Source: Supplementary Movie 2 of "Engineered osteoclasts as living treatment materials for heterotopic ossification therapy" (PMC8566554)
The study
The authors chemically modify the surface of osteoclasts, the multinucleated cells that resorb bone, with tetracycline, a compound that binds calcium minerals. They test how these cells (TC-OCs) and unmodified osteoclasts behave towards calcified tissue.

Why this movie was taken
It is part of the atomic force microscopy (AFM) work on contact between cells and calcified tissue. Osteoclasts were grown from mouse bone marrow cells with M-CSF and RANKL; this movie is of the tetracycline-modified group, and a separate movie shows unmodified cells. Cells were seeded on glass and cultured for 24 h. A tipless cantilever carrying calcified tissue powder was moved by scripted nanomanipulation in culture medium. The view is a single panel without fluorescent markers, apparently a monitor filmed by camera. The dark bar entering from the right is taken to be the cantilever; nothing is labelled. No scale bar, clock or frame interval is given.

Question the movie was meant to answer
How does a tetracycline-modified osteoclast behave when a cantilever carrying calcified tissue contacts it and is moved?

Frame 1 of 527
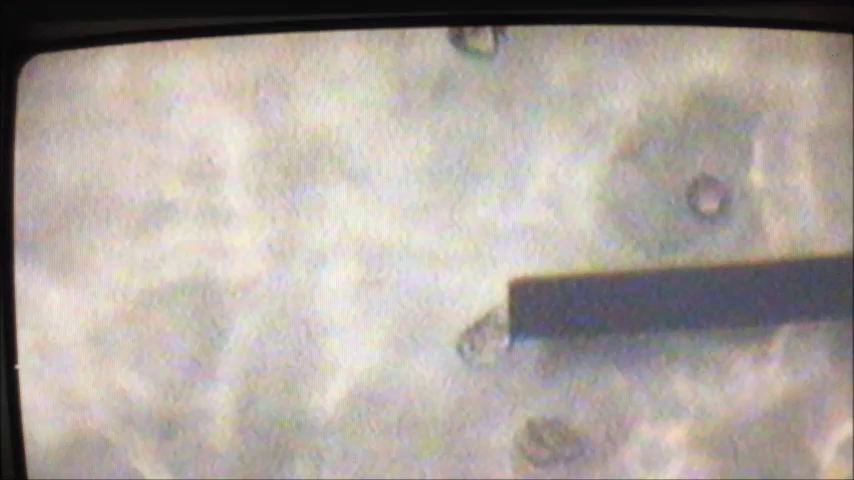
Osteoclasts are large cells made when M-CSF and RANKL drive bone marrow precursors to fuse. On bone they anchor through integrins, chiefly αvβ3, in podosomes that can assemble into an actin sealing zone, then pump acid and secrete cathepsin K into the enclosed space. Here they sit on glass, so any adhesion already made is to the glass or its adsorbed protein, and nothing in view shows resorption. Tetracycline chelates calcium, so its presence on the cell surface should give the membrane an immediate chemical grip on hydroxyapatite, in addition to slower receptor-based adhesion. Moving a mineral-bearing cantilever tests whether that grip holds under load and whether it competes with the cell's hold on its substrate.

At the start, a compact, refractile body lies at the cantilever's free end, either a rounded cell being touched or the mineral grain itself; one frame cannot separate these, nor show whether anything is bound. Similar compact bodies lie apart from it. Beside the cantilever, a broad, faint, darker area surrounds a small ring-like body, possibly a thinly spread cell with a vacuole or a rounded cell on top, though uneven illumination could mimic the spread part. Nuclei cannot be counted, so osteoclast identity rests on the culture method.

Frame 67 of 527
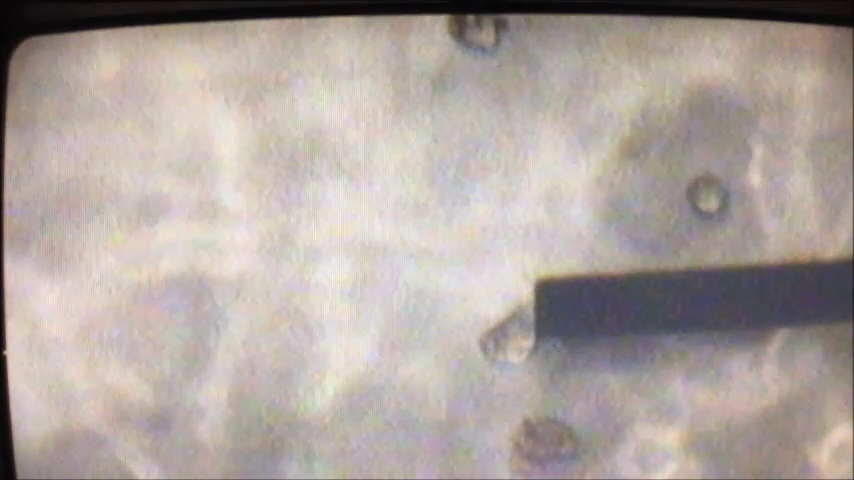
The body at the cantilever's free end is mechanically coupled to it. The cantilever stays almost still for most of this interval, then draws back toward its base late on by about half its own width, and the body travels with it, lagging by no more than about a twentieth of that width. The other compact bodies and the ring-like body hold their places relative to one another, so this is a pull on one object and not a shift of the whole dish.

The body follows without obvious stretching or a trailing tether. A rounded osteoclast stuck to mineral on the lever and only weakly held to the glass would do this. That is probably the better reading, because in the separate movie of unmodified cells no grain is visible at the lever's end, and the object there is a smooth rounded cell of about the same size relative to the lever. A calcified grain fixed to the lever would also follow, and this body's granular texture keeps that open, so tetracycline-mediated binding is not yet shown.

The putative spread cell beside the lever keeps its outline and position, so no load is visibly reaching it, and no active cell response can be seen.

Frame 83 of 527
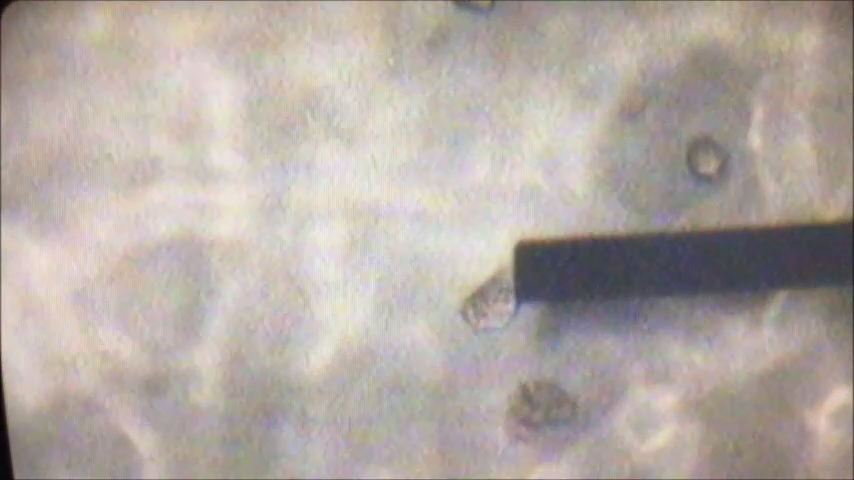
The body at the cantilever's end is held fast in both directions. The lever reverses and advances steadily away from its base by about a quarter of its own width. The body keeps its place at the corner throughout. The upward shift of the whole scene comes from the filming camera, since the monitor's edge moves with it.

Simple pushing could explain this advance but not the earlier pull, so the body is attached. It shows no visible drag or stretching, so any anchorage to the glass is weak. A rounded cell lifted by its bond to the mineral would move this way, and so would a calcified grain fixed to the lever; the stroke does not separate them.

The broad dark area beside the lever has a somewhat clearer border, with a second small body at its edge that was already faintly visible earlier. This adds little support for a thinly spread osteoclast, because sharper focus could account for it. The area is not visibly deformed, so no load is seen reaching any spread cell.

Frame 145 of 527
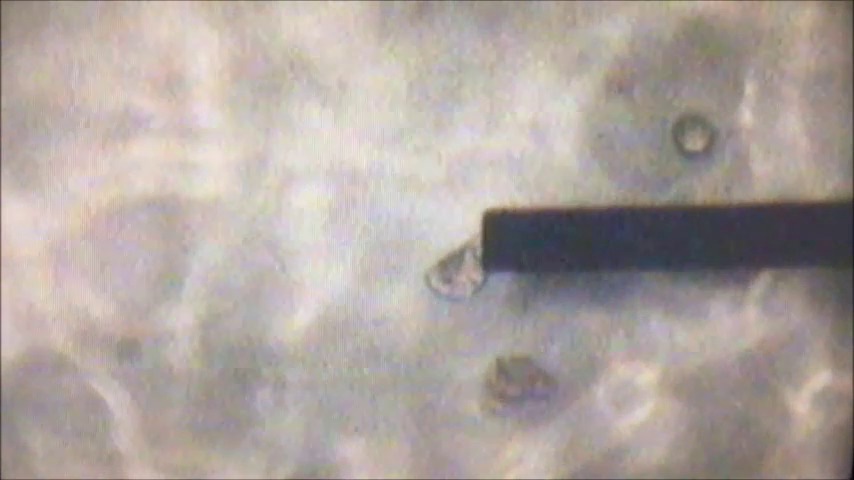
The body at the cantilever's end withstands repeated reversal of load. The lever advances by roughly two-fifths of its width, draws back slightly further, then advances again by about half as much and stops. The body follows each stroke at the same corner without tether or slip, but it pivots a little, trailing by under a tenth of the lever's width as the lever withdraws. Its bond therefore outlasts alternating push and pull, and any drag from below is slight.

The body now shows a granular interior inside a clear rim. The interior resembles that of the unattached body nearby and would suit mineral, while the rim would suit a rounded cell, so texture does not settle its identity.

The putative spread cell and its ring-like inclusion neither move with the strokes nor retract, after allowing for camera drift and slight rotation. An osteoclast spread there and bound to the moving body should show stretch or displacement, so no load is probably reaching it. These frames still do not isolate the tetracycline-mineral bond.

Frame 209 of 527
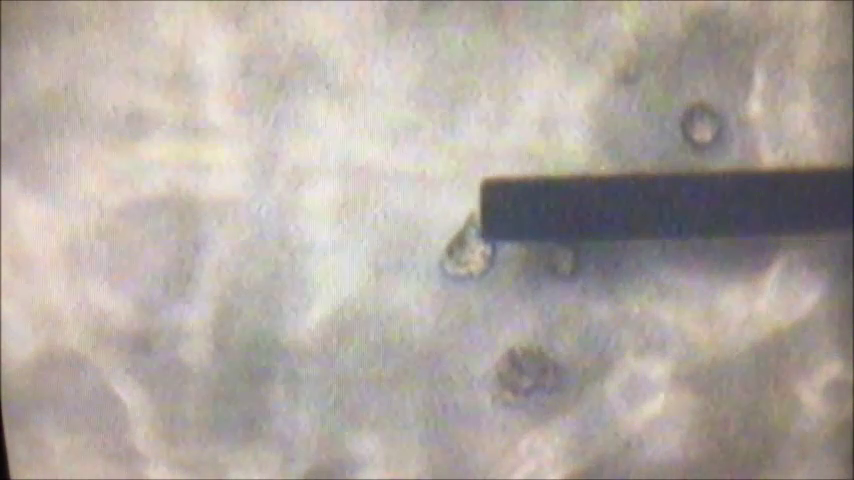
The body at the cantilever's end now meets resistance from below, or yields at its attachment. The lever holds nearly still, shifts slightly away from the putative spread osteoclast, then sweeps sideways toward it, partly reverses and sweeps again. The body makes only about half of each stroke, trailing off the corner and becoming more tapered where it meets the lever. It comes part-way back on the reversal, so the link is compliant and has not broken.

This weakens the earlier reading of a rigid bond with no grip on the glass. A grain pressed against glass or a thin cell could twist the lever or pivot; a rounded cell held at both ends could stretch. Without the contact plane visible, neither tetracycline binding nor integrin adhesion can be identified.

A small body uncovered beside the lever stays with the dish. The putative spread cell shows no pulling or retraction, so resistance cannot be assigned to it.

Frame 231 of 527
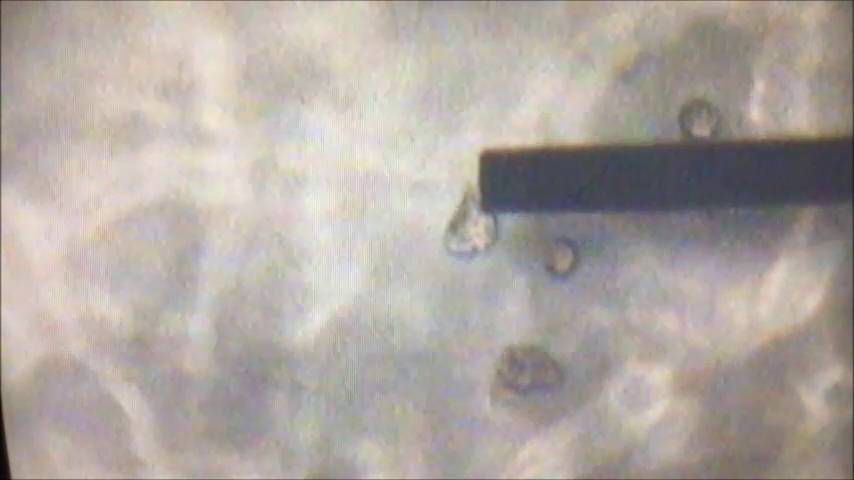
The body at the cantilever's end is still attached and is now carried along, so whatever limited it during the earlier sweeps no longer holds it back as much. The lever shifts quickly toward the putative spread osteoclast, holds, then makes a small further step. The body makes most of the first stroke and stays at the corner, hanging below it as a teardrop.

That teardrop neither rounds up nor visibly lengthens during the hold. A rigid grain that has pivoted would behave this way, its taper being its own shape or a neck of adhesive. A rounded cell pulled out at its point of attachment could also hold this form under steady tension, so tetracycline-mineral binding remains unresolved.

The lever's edge now just reaches the ring-like body in projection without displacing it, probably because it passes above. The small round body, now fully uncovered, also stays with the dish. The putative osteoclast shows no retraction or other response.

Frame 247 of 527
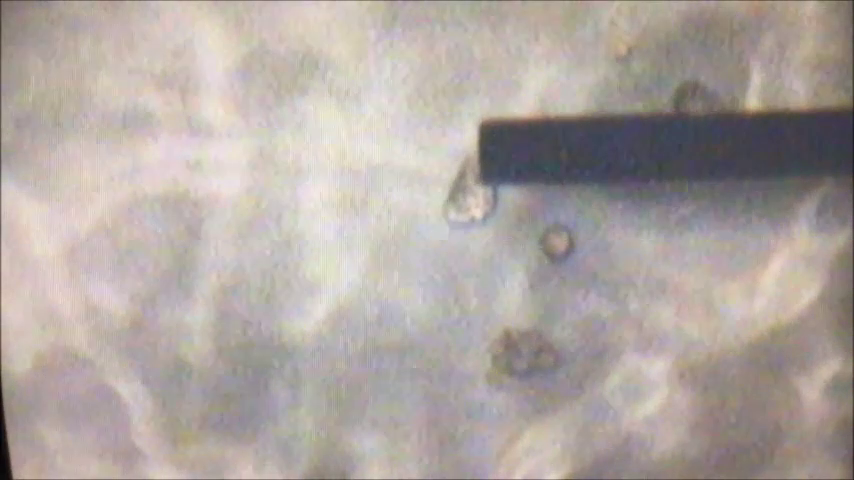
The body at the cantilever's end now travels almost in full with the lever, so nothing beneath it is resisting enough to register. Early in the interval the lever moves quickly, about a fifth of its width toward the putative spread osteoclast, then holds; the later drift carries lever and loose bodies together. The attached body completes the stroke and keeps its teardrop form, without recoiling or thinning at its narrow end. A cell held by its narrow end and trailing without much tension would look like this, and so would a pivoted calcified grain; a cell under strong tension is less likely, because some further stretch or relaxation would be expected.

The lever now covers part of the ring-like body without pushing it away from its neighbours, supporting passage above it.

The broad dark patches shift less than the compact bodies, by about a tenth of the lever's width in this interval, so they probably lie in another plane or reflect uneven illumination. This weakens the reading of a spread osteoclast on the same surface. No cell retracts, and tetracycline-mediated binding is not isolated here.

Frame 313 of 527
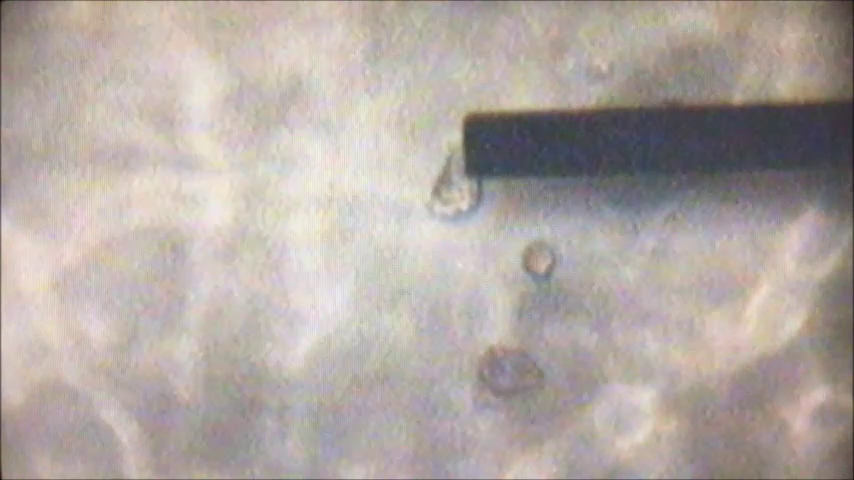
The body at the cantilever's end survives another sideways stroke and a long hold, still bound and still with little resistance from beneath it. The lever moves quickly at the start, by about a third of its width further across the ring-like body, then stays put relative to the loose bodies; their later shift together is camera drift. The attached body makes the whole stroke and keeps its teardrop shape, without lengthening, rounding up or creeping back during the longest hold since it took that form. A living cell under strong tension would probably relax or contract, so the body is either a calcified grain or a cell that is hanging from the lever under little load.

The earlier texture argument for mineral now looks weaker, because the loose granular body becomes smoother and more ring-like while staying in place, probably through a change of focus.

The broad dark patches shift again relative to all the compact bodies, by about a fifth of the lever's width, so they are probably not cells spread on the same surface. The lever now hides almost all of the ring-like body. No visible cell retracts, and tetracycline-mediated binding remains undemonstrated.

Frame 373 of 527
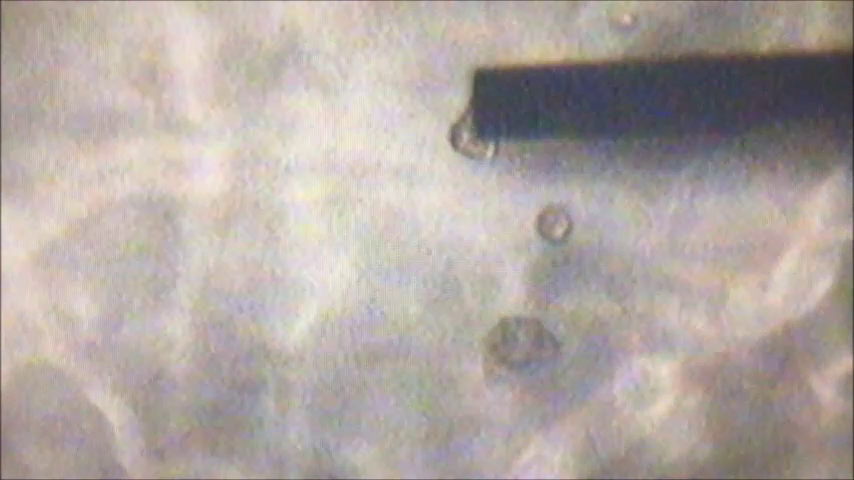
The body at the cantilever's end swings back toward the lever and stays bound, so its link to the lever or the body itself is compliant. Its teardrop form holds at first, then shortens abruptly mid-interval, within a few frames. The body's exposed end moves by about a third of the lever's width and tucks partly beneath the corner, while the lever's end keeps its place among the loose bodies. At the same moment the lever looks slightly wider, although the spacing of the loose bodies does not change. That suggests a change in the lever's height. The body then holds its new position; the shift of the whole scene and the late enlargement come from the camera.

Probably the lever was raised and drew the body off whatever weak contact lay below, letting it swing under its point of attachment. Recoil of a stretched cell on releasing the glass is also possible; active contraction is less likely, given the abrupt move. In each case the lever-side bond survived, but whether it is adhesive or tetracycline-mineral binding remains unknown. No spread cell visibly follows or retracts.

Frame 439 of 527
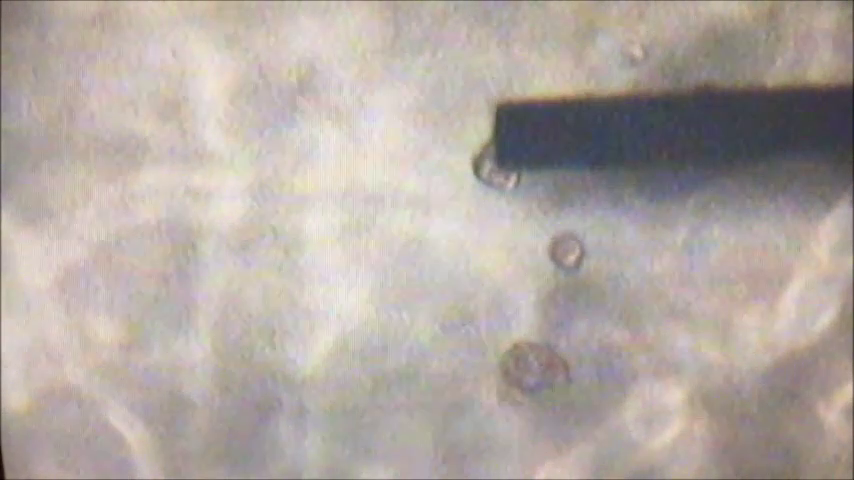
The body at the cantilever's end again fails to follow the lever completely, so either something below holds it or its joint to the lever is flexible. After a hold, the lever draws back toward its base by almost a third of its width, mostly in one quick step, pauses, then advances a little over half that distance. The body makes only about half of the withdrawal, emerging from beneath the corner as a tapered, granular wedge, and is partly covered again as the lever returns. It never separates, so the lever-side bond survives another reversal.

A contact below need not have failed earlier, or it may have re-formed. A rounded cell held by both the mineral on the lever and the glass would lag in this way; a grain dragging on glass while pivoting would also do so. Much of the apparent shape change is simply uncovering.

The loose bodies hold their spacing and no spread cell visibly stretches or retracts, so tetracycline-mediated adhesion cannot be separated from adhesive or ordinary cell attachment.

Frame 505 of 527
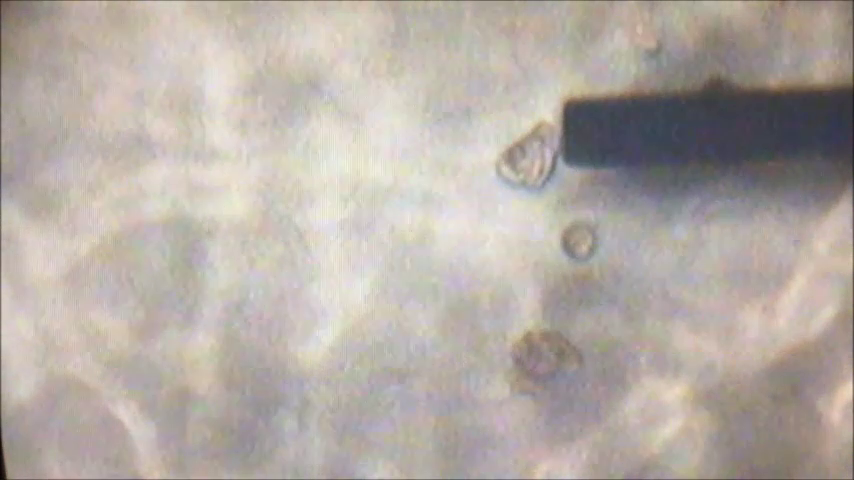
The body at the cantilever's end yields at its link to the lever and largely stays with the dish, so its hold below now resists more strongly than that link. The lever withdraws toward its base in steps totalling about four-fifths of its width. The body follows at first, by roughly a quarter of that distance at most, then nearly keeps its place beside the loose round body while the lever slides off it. Only a narrow gap opens along the lever's end, and the body's lower rim still lies close to the corner, so a last contact could remain.

Uncovered, the body is a tapered, granular wedge about as large relative to the lever as the rounded cell in the unmodified-cell movie. It neither recoils nor rounds up. Its angular form suits a calcified grain, while its size and rim suit a rounded osteoclast, and neither is excluded.

If it is a tetracycline-modified osteoclast, its grip on the mineral was strong enough to carry it through the earlier strokes but was now outmatched by adhesion below. If it is a grain, it has been left on glass or on an unseen cell. No cell edge is resolved beneath it, so the movie cannot say which bond gave way.

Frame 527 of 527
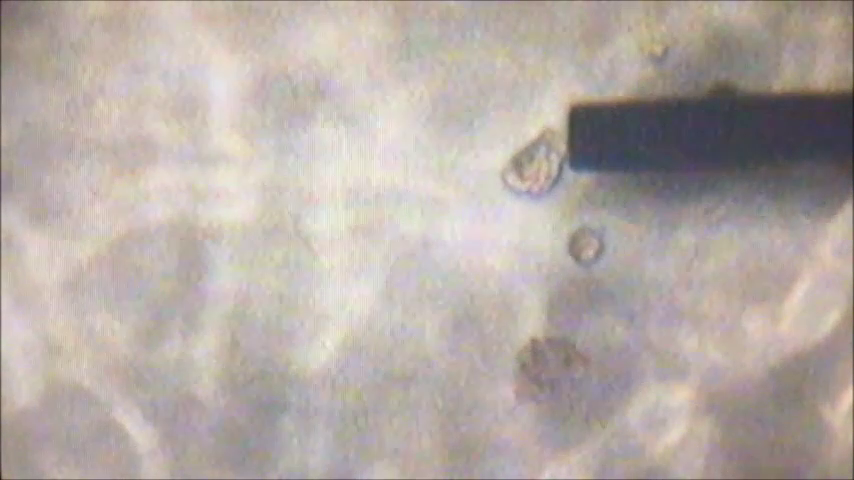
The body stays where the lever left it, with no sign of recoil, rolling or drifting away, and the lever makes no further stroke. Lever, body and loose round body shift together by a small amount, as expected from the camera, so this hold adds no new load test. The body's tapered form, granular interior and clear rim persist.

The gap at the lever's corner remains narrow, and a thin or out-of-plane link could persist. The lever's slide past the body still indicates that something below resisted withdrawal.

If the body is a tetracycline-modified osteoclast, calcium chelation could have held it to the mineral without any slow, active response, and its failure to move now would reflect its hold on the dish. If it is a calcified grain, the glass or an unseen cell has kept it. No other cell is resolved beneath it, and none visibly retracts or engulfs it. The movie therefore ends with the body beside the lever, but shows neither tetracycline-dependent binding nor resorption directly.

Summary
Osteoclasts grip substrates through integrin-based podosomes. Tetracycline on their surface should add a fast, passive bond to calcium mineral. The movie tests such contacts mechanically. The compact body at the cantilever's end is probably a rounded tetracycline-modified osteoclast stuck to the mineral, although its angular, granular form leaves a calcified grain possible.

From frames 1 to 145 the body follows repeated pull and push, trailing by under a tenth of the lever's width. Around frames 175–209 it makes only about half of each sideways stroke, pivoting into a teardrop, which implies resistance below or a flexible link. It then travels with the lever through frame 313, for a total of more than one lever width. It swings beneath the corner within a few frames near frame 343, as the lever probably changes height. It lags again by about half during the withdrawal before frame 439, and by frame 505 the lever has slid off it. Between frames 373 and 527 it follows less than half of the lever's net withdrawal, ending beside the lever across a narrow gap. No cell visibly contracts, retracts or engulfs anything. No clock gives real times.

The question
The body stays with the cantilever through repeated strokes in several directions, then yields during the last withdrawal. This broadly fits the published description, that tetracycline-modified cells attached tightly to the cantilever, with the reservation that the link slips at the end. In the unmodified-cell movie the lever crosses a rounded cell sideways and back, then withdraws by about one lever width, and the cell keeps its place beside its neighbours throughout. The contrast is what mineral chelation by surface tetracycline would predict. It remains one cell against one, the unmodified-cell lever looks out of focus and may press less firmly, and the identity of the attached body is inferred. No force is measured, so glue, glass adhesion and tetracycline-mineral binding are not separated.

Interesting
First, the attached body lags, pivots and swings back (frames 209, 343 and 439), so part of the linkage is compliant. This could be a soft cell surface, flexible adhesive or lever twist; I am moderately sure of compliance, not of its source. Force curves with fluorescent membrane and mineral, repeated on bare glass, would separate these.

Second, the broad dark patches are probably not osteoclasts spread on the same surface. Between frames 209 and 313 they slide by about two-fifths of a lever width relative to all the compact bodies, as shading or another focal plane would. I am fairly confident, and their lack of retraction then says nothing about cell responses. Focusing through the dish with a membrane dye would settle it.

Third, the loose round and granular bodies hold their places as the lever passes, and the ring-like body it crosses shows again at its far edge late on (frames 481–527). Passage of the lever alone therefore does not collect objects. They could be unfused precursors, rounded osteoclasts or shed mineral. Their stability is fairly clear, their identity is not. Nuclear, viability and mineral stains, followed by gentle flow, would identify them and test their attachment.

